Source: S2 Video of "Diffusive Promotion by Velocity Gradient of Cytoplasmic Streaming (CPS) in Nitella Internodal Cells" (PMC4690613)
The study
The authors examine flow inside the giant cylindrical internodal cells of the green alga Nitella flexilis, using microinjected fluorescent tracer particles. Because injection means piercing the cell, they also film cells during needle insertion and removal.

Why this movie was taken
It covers the removal step. A sharpened glass needle on a micromanipulator, already inserted through the cell wall, is quickly drawn out. The cell is wild-type and unlabelled, held under an agar gel layer. This is a single-panel colour transmitted-light view on an inverted microscope (10× objective, NA 0.3), focused at the centre of the cell. No fluorescent marker is used; the green comes from chloroplasts, fixed in spiral rows inside the cell wall. Visible vesicles and organelles inside the cell were tracked by hand to measure streaming speed. Recording was at 15 frames per second; playback speed is not stated. No clock or scale bar is shown.

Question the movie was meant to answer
Does withdrawing the needle affect the movement of visible particles inside the cell, and if so, how and when?

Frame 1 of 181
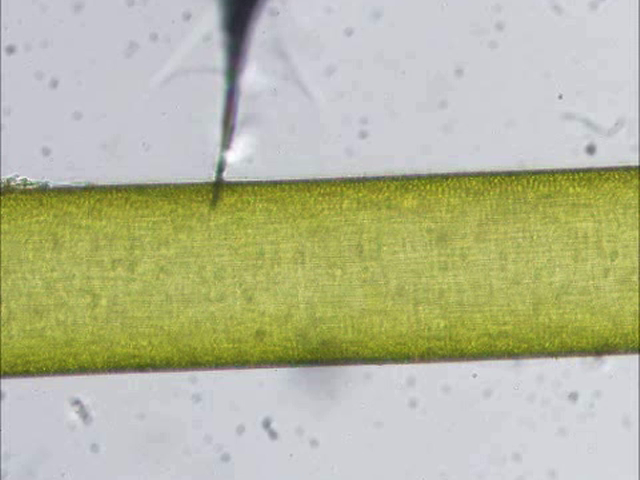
The internode is a single giant cell, a turgid cylinder whose wall holds in several atmospheres of pressure. Chloroplasts sit fixed in files beneath the plasma membrane; their pigment gives the fine lengthwise striping here, and looks denser along the flanks, where light crosses the layer edge-on. From other work on characean algae, actin bundles anchored to the inner face of these files serve as tracks for myosin XI, which pulls organelles along and drags the endoplasm with them. The moving endoplasm in turn drives the sap of the large central vacuole, so the whole cell is stirred.

These cells are also electrically excitable. In Nitella and Chara, a mechanical or electrical stimulus can trigger an action potential; the accompanying rise in cytosolic calcium stops myosin-driven flow within about a second, and it recovers over minutes. Pulling out the needle tests whether a sudden change in membrane tension, wound leak or pressure does something similar.

At present the needle still pierces the wall, its tip just inside the cell. The cell has kept its straight outline, with no obvious dent or escaping cytoplasm, so the wound is probably plugged by the glass and turgor largely retained. One still frame cannot show whether the endoplasm is streaming.

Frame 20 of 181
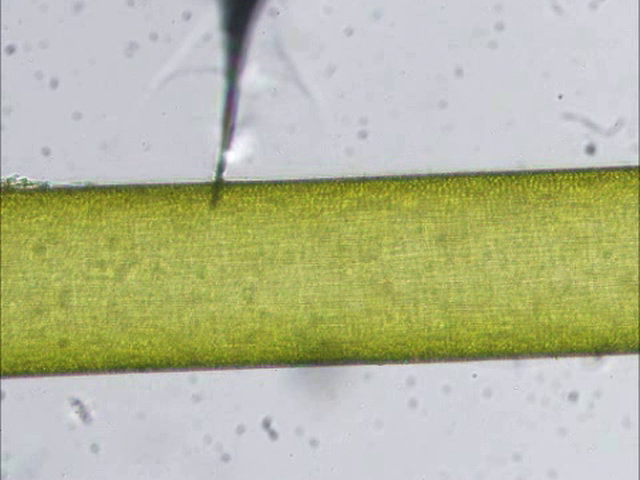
The cell is streaming with the needle still in place, so this interval is a pre-withdrawal baseline. Soft, dark bodies, probably vesicles or organelle clumps, travel lengthwise on both sides of the puncture while the wall and the particles outside stay put. All the clearest ones move the same way, toward the wound on one side and away from it on the other. Over this interval they cover from 3% to 13% of the cell's diameter, so neighbouring bodies travel at very different speeds.

At recording rate this is about 2–10% of the diameter per second, or some 10–50 µm/s if the cell is about half a millimetre wide, which is a guess. That is ordinary for characean cells, where the fastest endoplasm can reach 100 µm/s and the motion weakens with depth into the vacuolar sap (PMC4958633). The spread probably reflects such depth differences. Nearer the punctured flank, faint features run in the opposite direction, most clearly well along the cell from the needle, as expected if the returning stream overlaps in projection.

Myosin is therefore working despite the piercing. The outline remains straight and nothing visibly escapes around the glass, which fits a plugged wound.

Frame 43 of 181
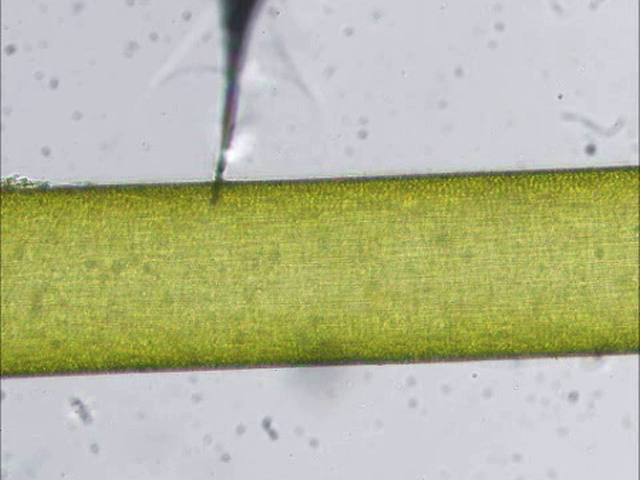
The cell is still in its baseline state, and the endoplasm and sap keep streaming at a steady rate past the lodged needle. Tracked bodies cover another 4–15% of the cell's diameter, with no clear trend toward faster or slower flow, so the baseline is stable up to the moment of withdrawal.

The bodies beyond the needle drift toward the puncture while those on the other side move away from it, so the main stream passes the wound in one direction. A myosin-driven stream does this; pressure pushing material toward or away from the hole would not. The fainter counter-stream continues nearer the punctured flank, at roughly 1% of the diameter per frame, which fits the two opposing bands of one circulating endoplasm seen through the same cell.

The wall stays straight and nothing visibly escapes, consistent with a sealed wound and no large loss of turgor. The cell shows no arrest or surge before withdrawal.

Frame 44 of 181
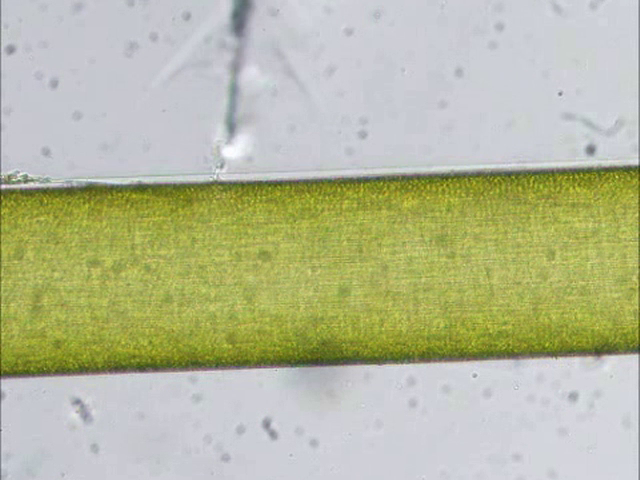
The cell's contents lurch toward the puncture as the needle leaves. Within this single frame step, at most about 0.07 s at recording rate, the mid-cell bodies beyond the needle jump toward the wound by about 5% of the cell's diameter close to it, 14% one diameter away and 25% two diameters away. Bodies on the other side shift by 1% or less, so this is not skipped time in the recording. Features nearer the punctured flank, probably in the endoplasm, hardly jump. The rush is thus mainly in the core, as expected if sap is driven by pressure past a cortex held by the wall.

The likeliest cause is turgor released when the hole lost its glass plug, with sap venting toward it; pressure was not measured. Why the displacement grows with distance and is so one-sided is unclear. Body depth or a nearby cell end may matter.

A short, refractile, granular strand now links the puncture to the withdrawn tip, and a clear band about 5% of the diameter wide opens along that flank. Both could be expelled cell contents, though wall material or gel pulled by the glass could look similar. The cell's width and outline hold, so a stiff wall hides any pressure drop.

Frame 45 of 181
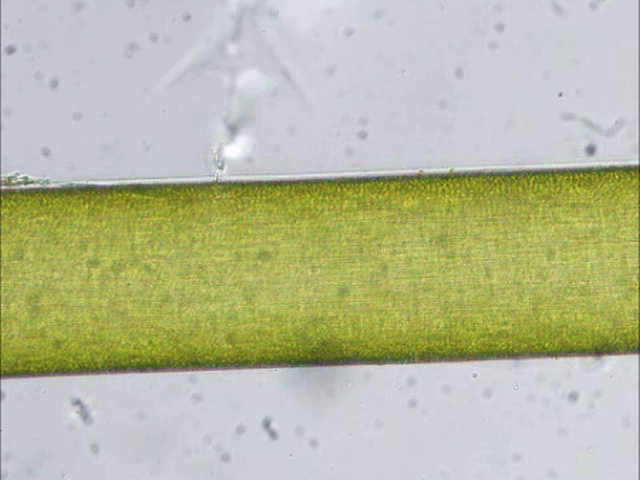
The rush of contents is over as suddenly as it came: bodies that leapt toward the wound now hold their new places to within about 1% of the cell's diameter and do not spring back. Whatever pressure drove it was spent, or the hole became blocked, within about one frame.

The cell is now free of the needle, and no outflow visibly builds up at the wound. The refractile strand stays at the puncture, neither following the glass outward nor lengthening, which suits a brief spurt better than a sustained jet. A pale, speckled patch marks the needle's path through the chloroplast layer. Whether the strand seals the hole is a guess.

The clear band along the punctured flank has already narrowed as its outer edge settles back toward the wall. Gel recoiling after the glass pulled on it would do this, and so could a small volume of vented sap soaking away; the narrowing alone does not separate them.

A single-frame step is too short to judge whether myosin-driven streaming continues.

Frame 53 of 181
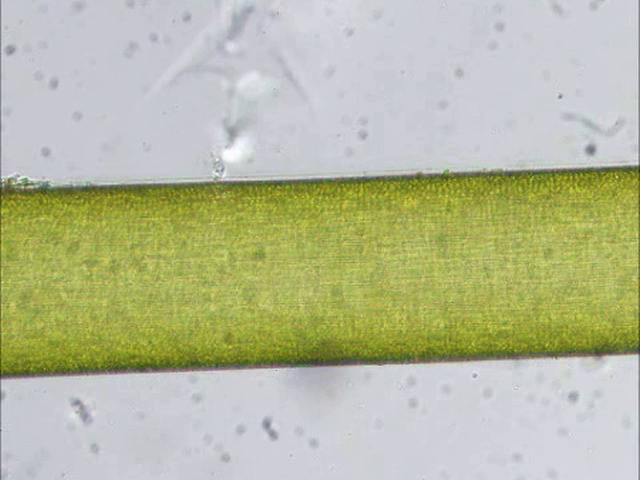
The cell is still streaming half a second after the glass left. Bodies on both sides of the puncture travel 2–6% of the cell's diameter in the baseline direction, away from the wound on one side and toward it on the other. After a pause of two or three frames this is at least as fast as before withdrawal. Myosin-driven flow has therefore survived both the loss of the needle and the rush of contents, and the shared direction shows that the rush toward the hole has not resumed.

Continued full-speed flow means that any arrest comes with a delay. In other characean work the streaming cytoplasm freezes when an action potential raises cytosolic calcium (PMC4958633); if such a signal has begun here, the flow does not yet show it.

The clear band along the punctured flank has narrowed most of the way, and the refractile strand has shortened into a compact, beaded clump against the wall. Both changes run toward the cell, which suits elastic recoil of gel or a surface layer, although draining sap remains possible. Cell width and outline are unchanged, so any pressure loss is too small to deform the wall visibly.

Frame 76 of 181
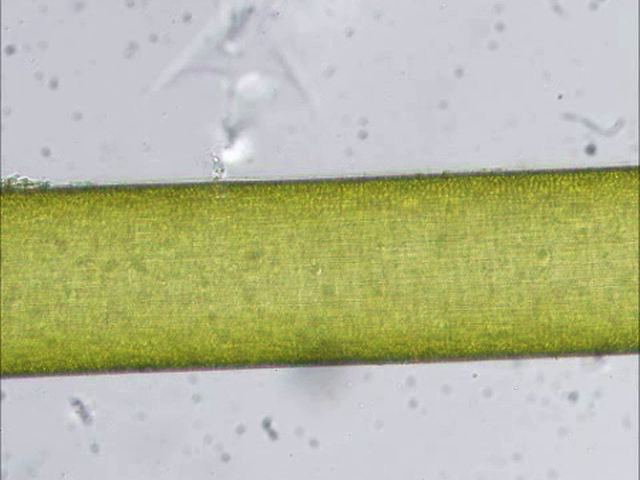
The cell's streaming now stops being fast. The bodies run at baseline speed until about 0.8 s after withdrawal, drop to roughly half by 1 s, and creep at a fifth to a quarter of baseline by the end of the interval, about 2 s after withdrawal at recording rate. Those on the needle's near side slow first, at about 0.6–1 s, and those farther along at about 1–1.5 s. The counter-stream nearer the punctured flank still runs fast until about 1.7 s and is only then flattening.

A delayed halt after normal flow fits active inhibition of the motor better than passive draining or friction, because sap in so narrow a cell should lose its momentum within a small fraction of a second. Calcium-dependent inhibition of myosin is the obvious candidate, but neither calcium nor membrane potential is reported here. The order from near to far could mean that the inhibiting signal spreads from the wound, though so few bodies at different depths make that a guess.

Bodies on both sides keep drifting in the same direction rather than converging on the hole, so a leak is not needed to explain the remaining motion. The beaded clump stays compact and the clear band is nearly back to its starting width.

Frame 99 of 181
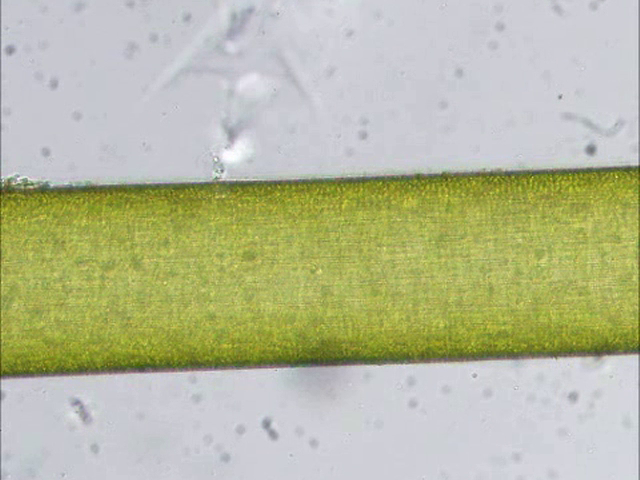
The cell has completed its slowdown, and its contents now only creep. Bodies on both sides of the puncture shift by about 1–2% of the cell's diameter over the interval, close to a tenth to a fifth of baseline speed, while particles outside stay put. The counter-stream nearer the punctured flank, the last part to move quickly, comes almost to rest about 3 s after withdrawal, so both arms of the circulation are affected.

A halt of both opposing streams points to the shared driving system, myosin on actin, rather than to a local obstruction at the wound. In other characean cells an action potential stops streaming and flow restarts slowly after some minutes (PMC4958633). The sequence here agrees, except that the stop is less than complete; excitation itself is not measured.

The remaining creep runs in the old streaming direction on both sides of the wound, away from it on the near side, so it looks like residual flow rather than a leak converging on the hole. The clump stays compact and the outline is intact, giving no sign of substantial outflow.

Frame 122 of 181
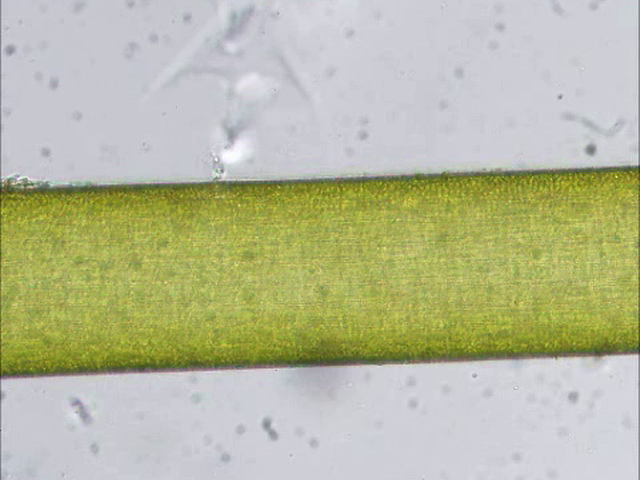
The cell remains in the same subdued state, with slow creep and no delayed surge, collapse or recovery. Bodies on both sides of the puncture move by up to about 2% of the cell's diameter, typically 1%, while the wall and outside particles hold still. That is around one seventh of baseline speed and similar to the previous interval, so the flow has settled at a low level.

About five seconds after withdrawal at recording rate, such a lasting drop fits incomplete inhibition of myosin, because something must keep driving the creep against viscosity. Which regulator holds the motor down is not shown here.

The near-side bodies still move away from the wound and the others toward it, which again speaks against a leak drawing contents to the hole. The clump stays compact at the wound and the outline is unchanged, giving no evidence of growing outflow or large turgor loss.

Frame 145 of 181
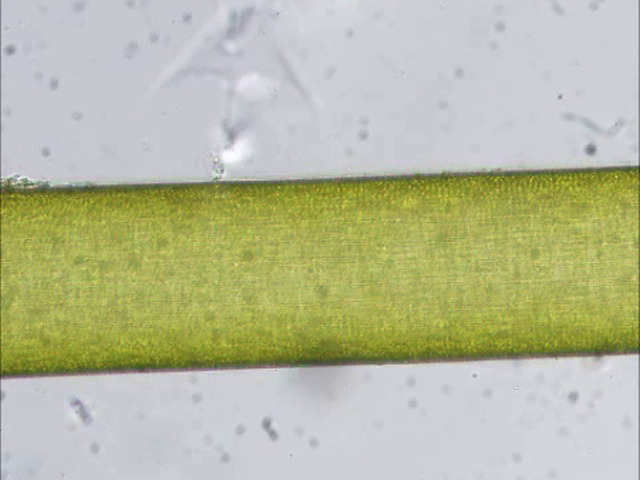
The cell keeps creeping, with no new response to the wound. Bodies on both sides of the puncture shift by about 0.5–2% of the cell's diameter in the old streaming direction, gradually and without a jump, while the wall and outside particles hold still. At roughly a tenth of baseline speed, this is level with or slightly below the previous interval, so streaming shows no sign of restarting.

If playback matches recording, withdrawal lies about 6.7 s back. A calcium-triggered arrest would be expected to last minutes, so the lack of recovery is what that explanation predicts, though damage to the motor system near a wound could look the same over so short a time.

Near-side bodies continue to move away from the puncture, so the creep does not converge on it. The compact clump and unchanged cell width again show no growing leak, though a small one remains possible.

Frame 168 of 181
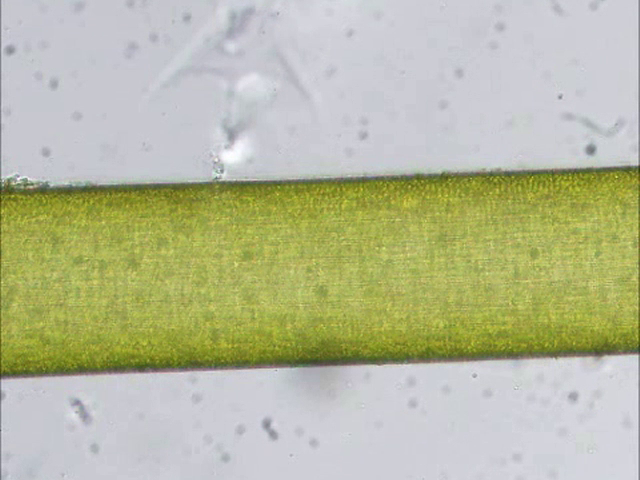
The cell's internal transport is now close to a standstill. Bodies near the puncture, at mid-cell and farther along shift by only about 0.5% of the cell's diameter over the interval, up to 1% for the fastest, less than a tenth of baseline speed. The movement still runs in the old streaming direction on both sides of the wound.

The creep has thus weakened a little further since the main slowdown, rather than recovering. A motor system still largely inhibited would behave this way; calcium-dependent inhibition of myosin remains the best-supported guess from other characean work, but neither calcium nor membrane potential is reported here.

Similar slow motion on both sides of the wound, all in one direction, gives no support to a leak drawing contents toward it. The unchanged clump and cell width agree, although they do not prove the wound is sealed.

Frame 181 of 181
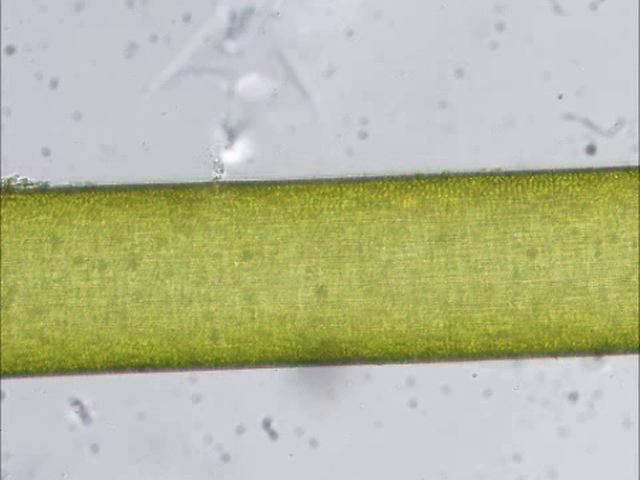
The cell ends the recording near rest, with no sign that rapid streaming is returning. Bodies on both sides of the puncture shift by about 0.3% of the cell's diameter, and at most 1%, in these last frames, less than a tenth of baseline speed.

At recording rate, about nine seconds have passed since withdrawal. In other characean work, streaming arrested by an action potential restarts slowly after some minutes (PMC4958633), so continued rest is expected if calcium has inhibited myosin.

Over the whole movie, withdrawal first drew the mid-cell contents beyond the needle toward the wound within one frame. Streaming then went on at baseline speed for most of a second and fell to a slow creep over the next second or two, in both opposing streams. The creep never converged on the hole. The timing ties the slowdown to withdrawal, but excitation, calcium and turgor were not measured. The compact clump and unchanged cell width argue against a large continuing leak.

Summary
Times assume playback at the recording rate. In characean cells, myosin XI walks along actin bundles under the fixed chloroplast files, dragging endoplasm and, more weakly with depth, vacuolar sap. An action potential raises cytosolic calcium and freezes this flow, which restarts after some minutes (PMC4958633). With the glass still in the wall (0–2.8 s), the cell streamed steadily: mid-cell bodies moved about 2–10% of the cell's diameter per second past the needle, and a fainter counter-stream ran the other way.

At about 2.9 s the needle came out. In that one frame step, mid-cell bodies beyond the needle jumped toward the wound by about 5% of the diameter near it and 25% two diameters away; those on the other side barely moved. A granular strand appeared at the puncture and a clear band opened along that flank. Streaming then continued at baseline speed for about 0.8 s, halved by 1 s and fell to a fifth or a quarter by 2 s. The counter-stream slowed last, by about 3 s. From then to 12 s only creep remained, falling below a tenth of baseline. The cell kept its outline, the band mostly closed by about 4 s and the strand became a compact clump.

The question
Yes, withdrawal affects the movement, in two steps: an immediate, one-frame lurch of the contents toward the wound, then a delayed slowing that begins about 0.8 s later and leaves near rest, without recovery by 12 s. In the companion movie of needle insertion, apparently in the same cell, bodies flow at similar speed and also stop within about 0.4–0.7 s of piercing, but without the lurch. The slowdown after either stimulus fits calcium-dependent arrest triggered by excitation; the movie reports neither. This is one cell, so how regular the response is cannot be judged.

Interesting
1. *A one-sided lurch on withdrawal.* Core bodies jump while features near the flank hardly do, which suits pressure-driven sap flow toward a hole that has lost its plug. I am confident of the jump, less of the cause: its growth with distance and one-sidedness are unexplained. Fast imaging of tracers at known depths, with a pressure probe, would test for venting.

2. *A delay before the halt, and an order to it.* Flow outlasts the stimulus by most of a second, and bodies on the near side stop before those farther along and the counter-stream. A signal spreading from the wound is a guess from few bodies. Calcium imaging with membrane-potential recording would show whether one excitation reaches the whole cell at once. Calcium channel blockers should prevent the halt.

3. *Residual creep in the old streaming direction.* Bodies on both sides keep moving the same way, by about 6–15% of the diameter between frames 44 and 181. This does not converge on the wound, so it is probably weak, incompletely inhibited streaming rather than a leak. Actin or myosin inhibitors would test that.

4. *A compact clump and a kept shape.* A smooth bleb and the same gel track stand at this spot before piercing in the insertion movie, so only part of the clump, perhaps its granules, need come from this withdrawal; a sealing role is a guess. The unchanged width may mean fast sealing or a stiff wall hiding pressure loss. Membrane and callose dyes and a pressure probe would help.

